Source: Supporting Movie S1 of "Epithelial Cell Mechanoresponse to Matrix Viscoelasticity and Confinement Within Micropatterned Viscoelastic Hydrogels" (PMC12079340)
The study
The authors make fibronectin-coated polyacrylamide hydrogels whose stiffness and stress relaxation can be set independently (soft, about 0.3 kPa, or stiff, about 3 kPa; each elastic or viscoelastic). They test how these properties, and confinement on narrow fibronectin lines, affect single MCF-10A human breast epithelial cells.

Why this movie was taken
It is one of four films of cells migrating on unpatterned gels, one per gel type. By its caption this one is the stiff elastic gel; no label in the frames confirms the gel type. Cells were plated sparsely, left to adhere for at least 24 h and treated with mitomycin C for 1 h to arrest division before filming. Single panel, DIC transmitted light (grey), no fluorescent marker. Images every 3 min for 15 h (301 frames); printed clock 00:00 to 15:00 hh:mm. Scale bar 100 µm. The dark irregular clumps are not identified in the paper.

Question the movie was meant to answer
How do individual cells move on this substrate over 15 h, in speed, distance and directional persistence?

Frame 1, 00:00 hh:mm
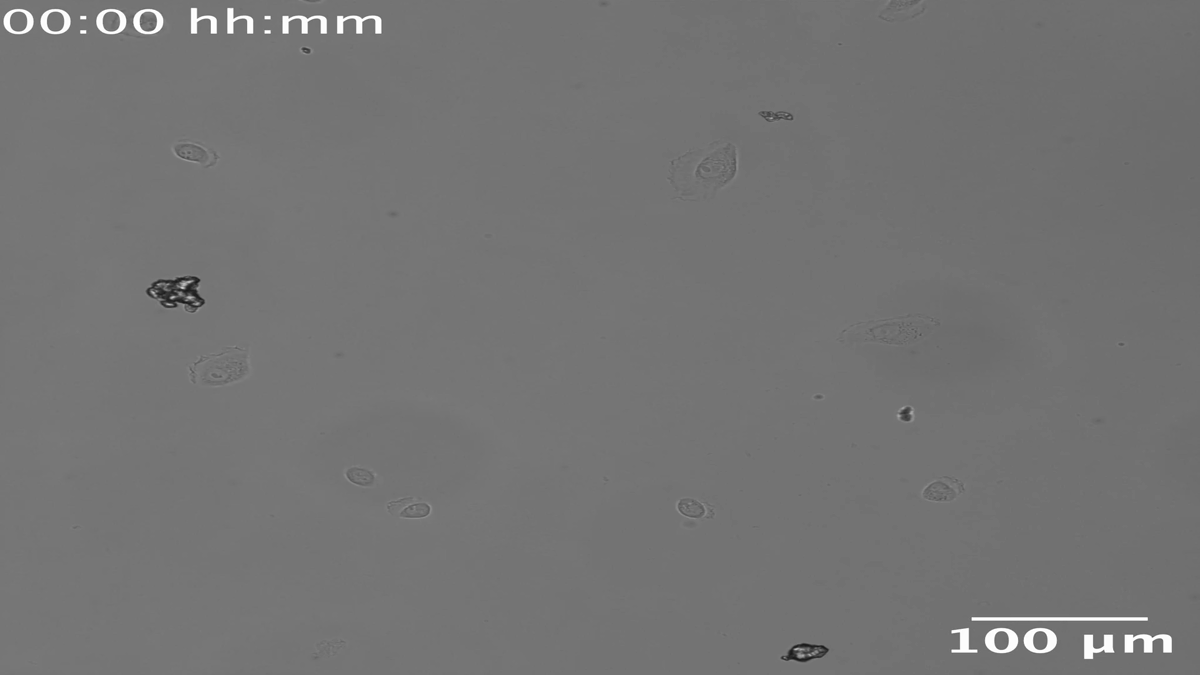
Single MCF-10A breast epithelial cells are crawling, or poised to crawl, on a fibronectin-coated gel that by the caption is stiff and elastic. Such a cell normally moves by polymerising actin behind its leading membrane to push out a thin lamellipodium, binding fibronectin through integrins, and using myosin II to pull on those adhesions and retract its rear. An elastic gel stores that pull rather than relaxing it away, so adhesions stay loaded; about 3 kPa should offer enough resistance for them to mature. With division blocked by mitomycin C and neighbours mostly far apart, the tracks over 15 h should mainly reflect each cell's own motility, in speed, distance and persistence.

The population starts out varied. Several cells are well spread and lopsided: the one beside the large clump has a ruffled, scalloped margin along one side and a smooth opposite edge, and another, near the top, spreads a broad, thin lamella away from its off-centre nucleus. Others are small and compact, yet most of these also carry a narrow ruffled crescent on one side; only one lower-left cell shows none. Nearly all therefore look polarised, though one frame cannot show movement. The dark, refractile clumps are unidentified; dead-cell aggregates or debris are both possible, and whether they move will help decide. The film is squeezed vertically about 1.8-fold, so round cells look oval; distances in these notes are restored to true proportion.

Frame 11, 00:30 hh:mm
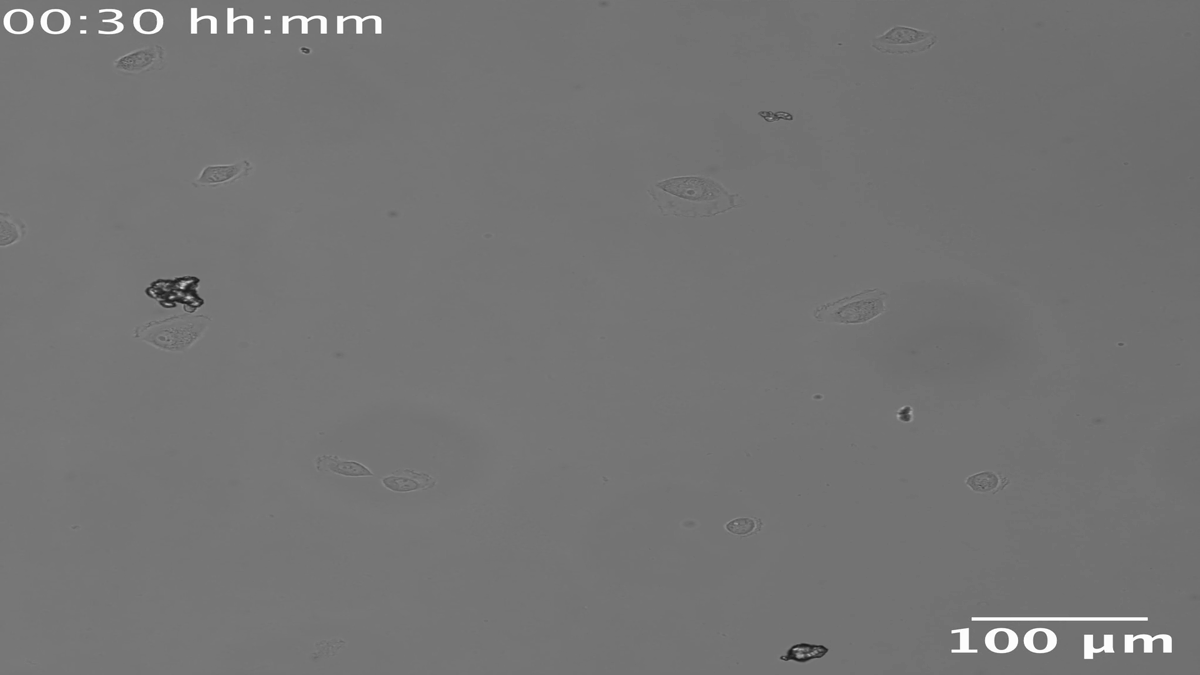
The cells are migrating actively, in different directions, while the dark clumps hold their positions. That rules out stage drift and makes the clumps look like inert material stuck to the gel. The cell below the large clump advances about 45 µm, roughly 1.5 µm/min, with its scalloped margin leading and its smooth edge following. This supports reading that margin as an actin-driven lamellipodium, with myosin probably pulling the rear in.

The long cell on the right creeps forward about 30 µm, then shortens late as its trailing end withdraws, probably when rear adhesions release. The upper cell travels less, and its broad lamella shifts from one flank round to another, suggesting that its front was rebuilt elsewhere and its direction reset.

Several compact cells cover about 25–35 µm, so limited spreading does not mean limited motility here. The two lower-left cells meet: the lamella of one reaches the other at about 00:18, and by 00:27 only a thin point joins them while their ruffles face away from each other. That resembles contact inhibition of locomotion, in which touching cells rebuild their fronts elsewhere, but one encounter could be chance.

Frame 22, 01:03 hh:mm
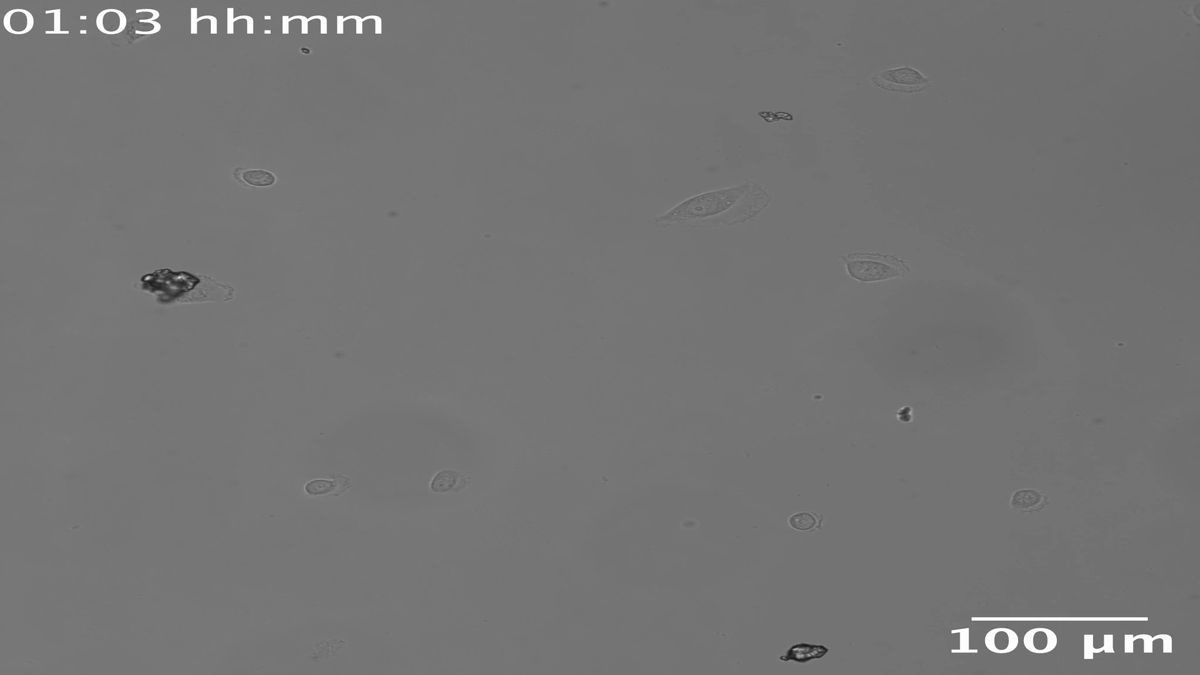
The cell below the large clump keeps crawling toward it and slips beneath it by about 00:48. It then pushes a scalloped lamella out from the far right side, so its path has bent from upward to sideways. As it passes, the clump tilts, compacts and shifts slightly, with part going out of focus. I called the clumps stuck to the gel, but this one is only loosely held and is probably being lifted or carried by the cell; the others stay put.

The two lower-left cells separate from roughly 30 to 70 µm, so any contact formed no lasting junction. The left one turns as its lamella moves around its margin from left, through below, to right. The compact cell above the clump shows a similar shift, probably as actin assembly moves along the edge.

The small lower cell covers about 36 µm (around 1 µm/min) steadily rightward, so persistence differs among neighbours. The broad upper cell gains length more than distance, with a wide front and a thin tail probably still anchored.

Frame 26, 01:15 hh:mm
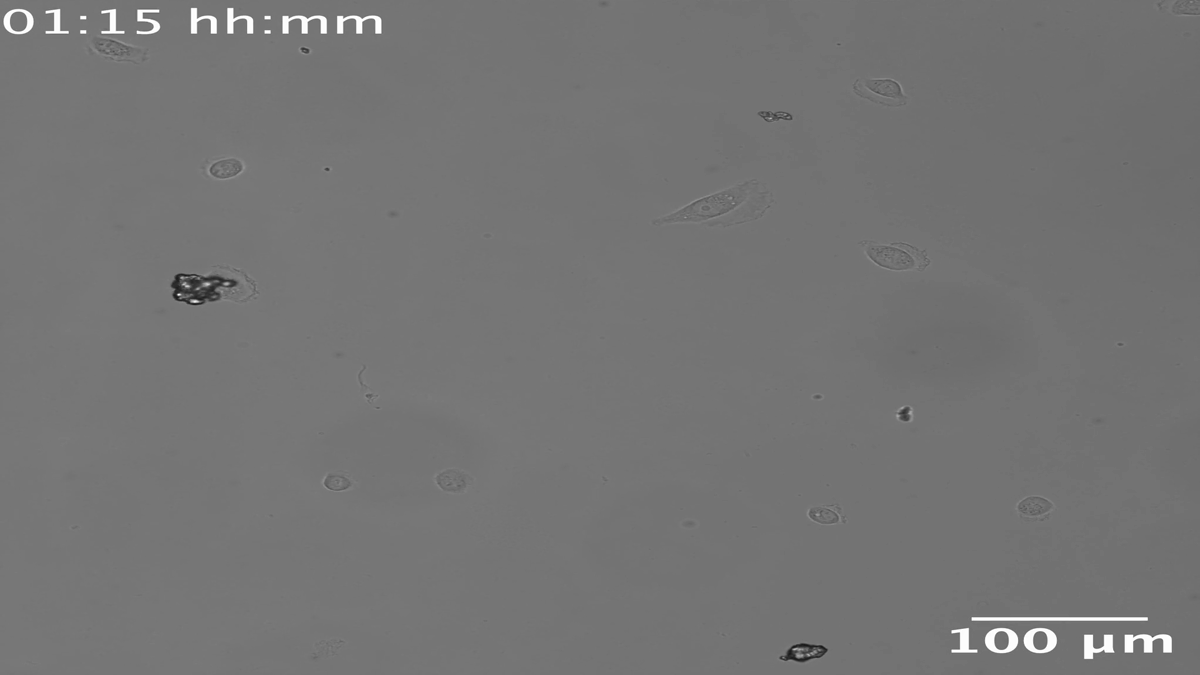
The cell beneath the large clump is now carrying it, which supports the earlier guess that the clump had come loose. The lamella advances steadily away from the clump at about 1 µm/min and broadens into a fan with a ruffled edge. The clump barely moves until 01:06, then follows by nearly 20 µm in 9 min. This lag fits a front that extends first while the rear and body catch up later, probably as rear adhesions release and myosin contracts. The clump hides the rear, so the release itself cannot be seen.

The compact cell above moves about 18 µm leftward, toward the side where its lamella had shifted, so that shift did set its new direction. The small lower cell holds its rightward course at about 1 µm/min. By contrast, the left cell of the lower-left pair slows and rounds as its lamella shrinks, and the broad upper cell hardly moves, its thin tail still extended and probably anchored.

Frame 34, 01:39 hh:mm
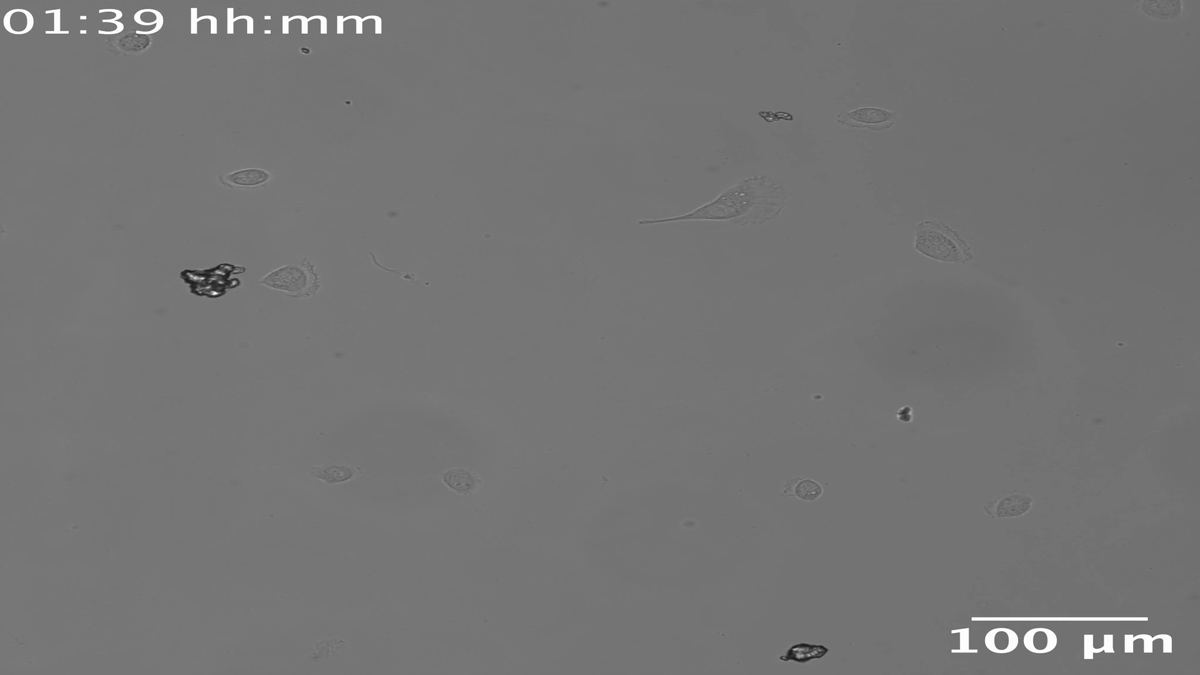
The cell under the large clump crawls clear of it, so carrying the load was only a passing phase. The cell's front keeps advancing at about 1.4 µm/min, narrowing to a point around 01:30 and then widening again into a ruffled crescent, while the clump follows by only about 10 µm. The tapered rear is still at the clump at 01:36, then jumps about 10 µm by 01:39. That fits a final attachment letting go under myosin tension, though whether it held the clump or the gel cannot be seen.

Persistence differs between cells, but turning is smooth rather than abrupt. The long cell on the right covers about 29 µm on a fairly straight path. The small lower cell curves from rightward to upward and begins to come back left. The compact cell above the clump does not stall: its lamella travels clockwise around the margin, from right (01:21) through below (01:30) to left (01:39–01:42), and the body follows that arc for over 30 µm at more than 1 µm/min. A front that slides along the edge, rather than one that dies and is rebuilt, probably steers it.

The broad upper cell's tail tip extends about 10 µm backward, so I was wrong to treat it as merely anchored; it may be protruding weakly at both ends.

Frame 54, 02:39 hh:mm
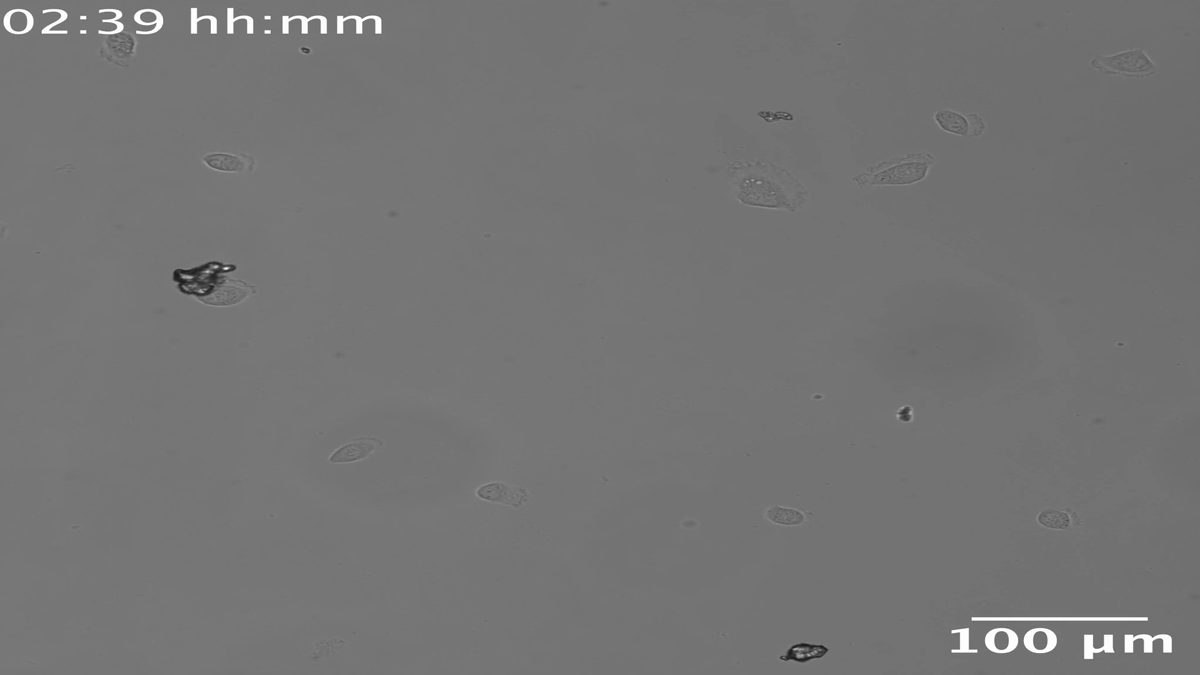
Cells here turn by moving the front along the margin, and the cell that had left the large clump loops right back. Its lamella first spans the right side, then sweeps clockwise: it lies below by 01:51–01:57 and on the lower left by 02:06–02:15. The body follows in a curve of over 110 µm in the hour, close to 2 µm/min, turning up under the clump at the end. The clump holds still until the cell arrives, then tilts again, so my "passing phase" of contact was premature. A steady turn could explain the return without any attraction.

The compact cell above the clump is the clearest case. Its lamella goes round again, from the top at 01:57 through right, below and left to the top at 02:27, and on to the right by 02:36, about 35–40 min a lap, so its body covers some 80 µm yet ends under 20 µm away. A laterally travelling zone of actin assembly is plausible. The small lower cell also closes a loop, counterclockwise.

The compact cell at the upper right stretches to about 50 µm by 02:06, then collapses toward its right end by 02:15: slow extension followed by fast rear release, probably driven by myosin. The broad upper cell's long tail persists, then is withdrawn by about 02:33. The long right-hand cell keeps its front and travels almost 80 µm up and leftward on a gentle curve.

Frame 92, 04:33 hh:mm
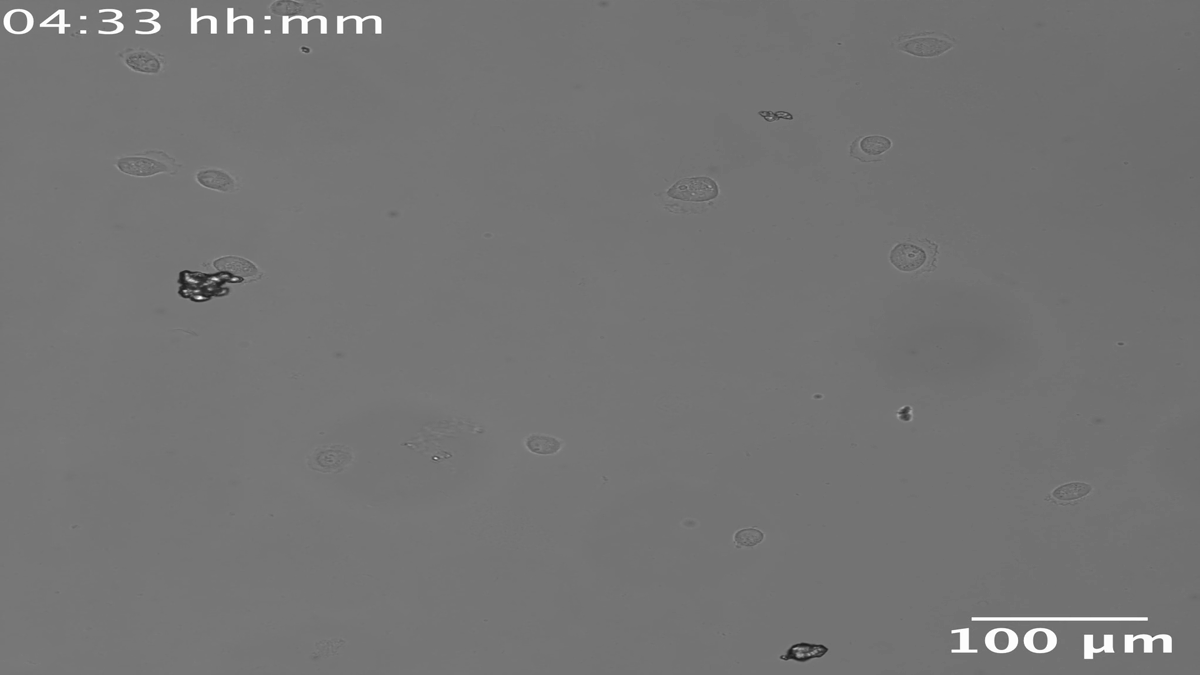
Two kinds of track have separated: some cells circle in one place, while others hold a front and run. The cell at the large clump covers over 200 µm but ends about 30 µm from its start. It goes from below the clump to its right, onto its upper edge, across it, then right, up and back by 04:33, always turning counterclockwise. So many returns weaken my chance explanation; a physical tether, a local adhesive cue or a built-in turn are all plausible.

By contrast, the far upper-right cell travels about 120 µm mostly leftward, roughly 1 µm/min, and its compact neighbour matches that pace leftward after 03:18. Similar speeds with such different net displacements point to polarity stability as the main difference.

Two encounters separate cells. At the left edge, a cell that had just entered is overtaken by the lamella of a much larger granular cell from about 03:33. Its own lamella faces away from the contact; the large cell narrows to a thin tail still touching it at 04:03, lets go by 04:09, and the two part. The long cell nearly meets the broad upper cell around 03:18, then turns down and right, ending about 140 µm away. Both resemble contact inhibition of locomotion, the first with visible contact.

Meanwhile a stringy, granular patch, probably debris, drifts in and settles between the two lower-left cells by 04:09.

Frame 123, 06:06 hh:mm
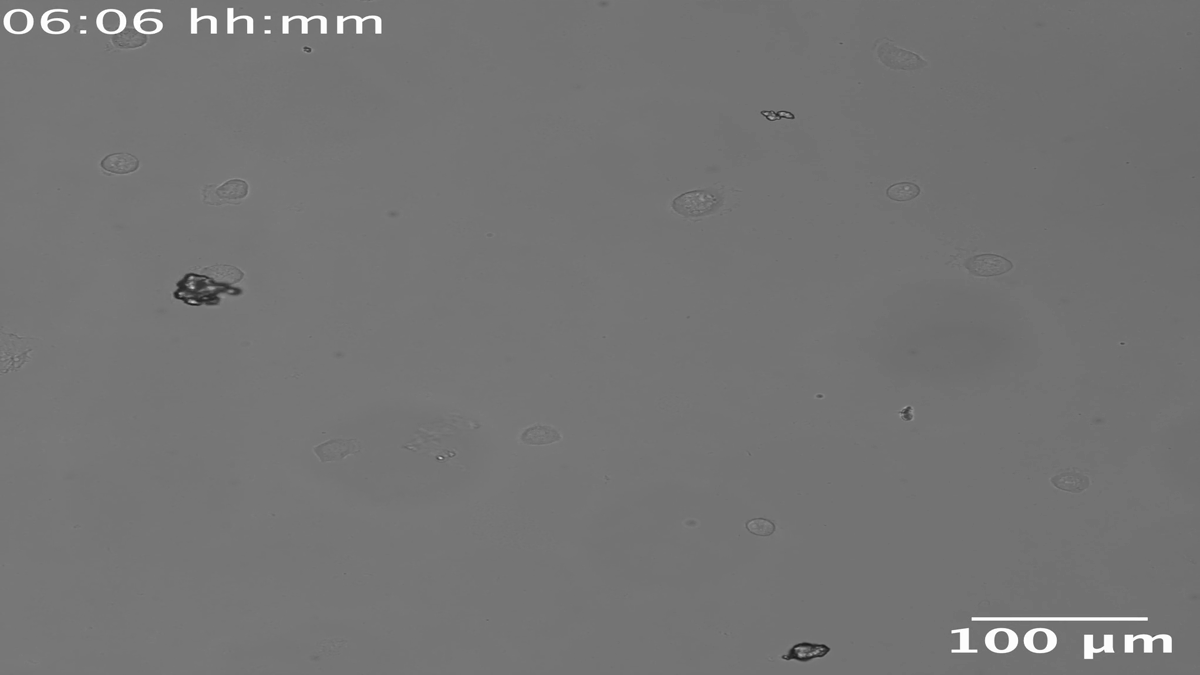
Two neighbouring cells above the large clump now collide and repolarise, giving a stronger case for contact inhibition of locomotion than the earlier near-meeting. The left cell advances about 30 µm, right lamella leading, and touches the compact cell at 04:42. Its ruffles swing below it by 04:45 and to the opposite side by 04:48; a narrow bridge joins the pair at 04:54 and is broken by 04:57, when both fronts face outward. By 05:00 the centres are about 50 µm apart. Contact probably suppresses Rac-driven actin assembly locally and frees a front elsewhere, though this lamella swept along the margin as it does in uncontacted cells here, so an ordinary turn could look the same. No lasting junction forms.

The clump's cell moves about 30 µm away, then builds ruffles facing back by 05:03 and returns. That looks like active crawling, which weakens a simple tether recoiling. It leaves again briefly, then slips against the clump as the clump tilts.

The upper-right cells that ran leftward now dither or drift back, so my "two kinds of track" look more like temporary polarity states. The cell below them covers about 60 µm, mainly rightward, before curving back.

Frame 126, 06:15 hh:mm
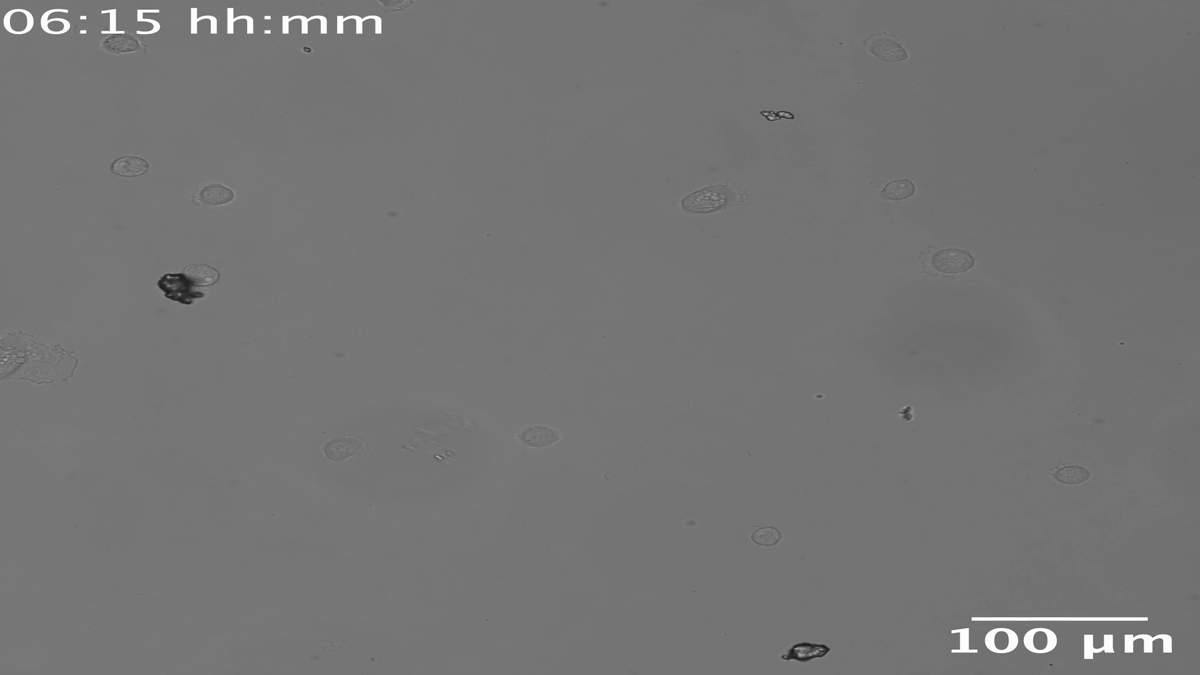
The cell at the large clump is moving its load again: cell and clump shift left together by roughly 12 µm while the clump tilts, and the cell rounds up. The clumps elsewhere stay still, so the force is local, but whether the cell drags or pushes it is unclear.

At the left edge of the field, a large granular cell rapidly builds a lamella toward the interior. Its margin creeps at first, becomes jagged and spiky by 06:12, then fills out into a broad fan by 06:15, gaining more than 20 µm in 9 min. The final pace, near 4 µm/min, far exceeds the usual 1 µm/min of body movement, probably because actin-driven spreading precedes translocation.

The right-hand cell that had bent back now runs about 20 µm leftward, over 2 µm/min, so speed varies as well as persistence. The two cells that collided earlier converge again, from nearly 70 to just under 60 µm apart, so that repulsion was temporary.

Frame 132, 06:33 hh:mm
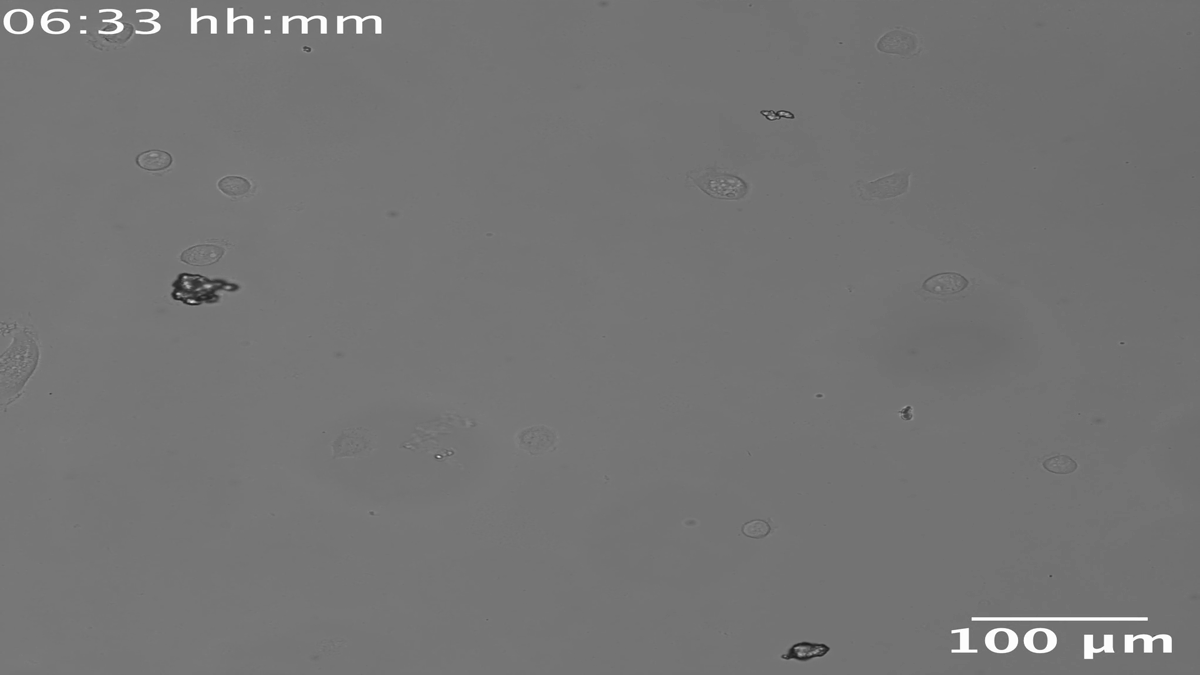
The cell at the large clump crawls off it, and the two come apart. It builds a lamella on its upper-left flank by 06:21, pointing away from the clump. The body follows, clearing the clump by about 06:30, roughly 20 µm above its start. Meanwhile the clump swings back about 12 µm rightward and lies flatter, then stays put from 06:24. That suggests it was propped or pulled by the cell and settled when unloaded, without a firm tether.

The left-edge cell fails to follow its new fan. The fan stops growing, then collapses by about 18 µm between 06:27 and 06:33, leaving a smooth concave edge while ruffles retreat to the top. So my reading that spreading would precede translocation was wrong here: adhesions probably failed to stabilise, and myosin turned this side into a rear.

The two earlier colliders now move rightward in parallel. The right one switches its lamella from left to right while some 30 µm of gel separates them, so this reversal needed no visible contact.

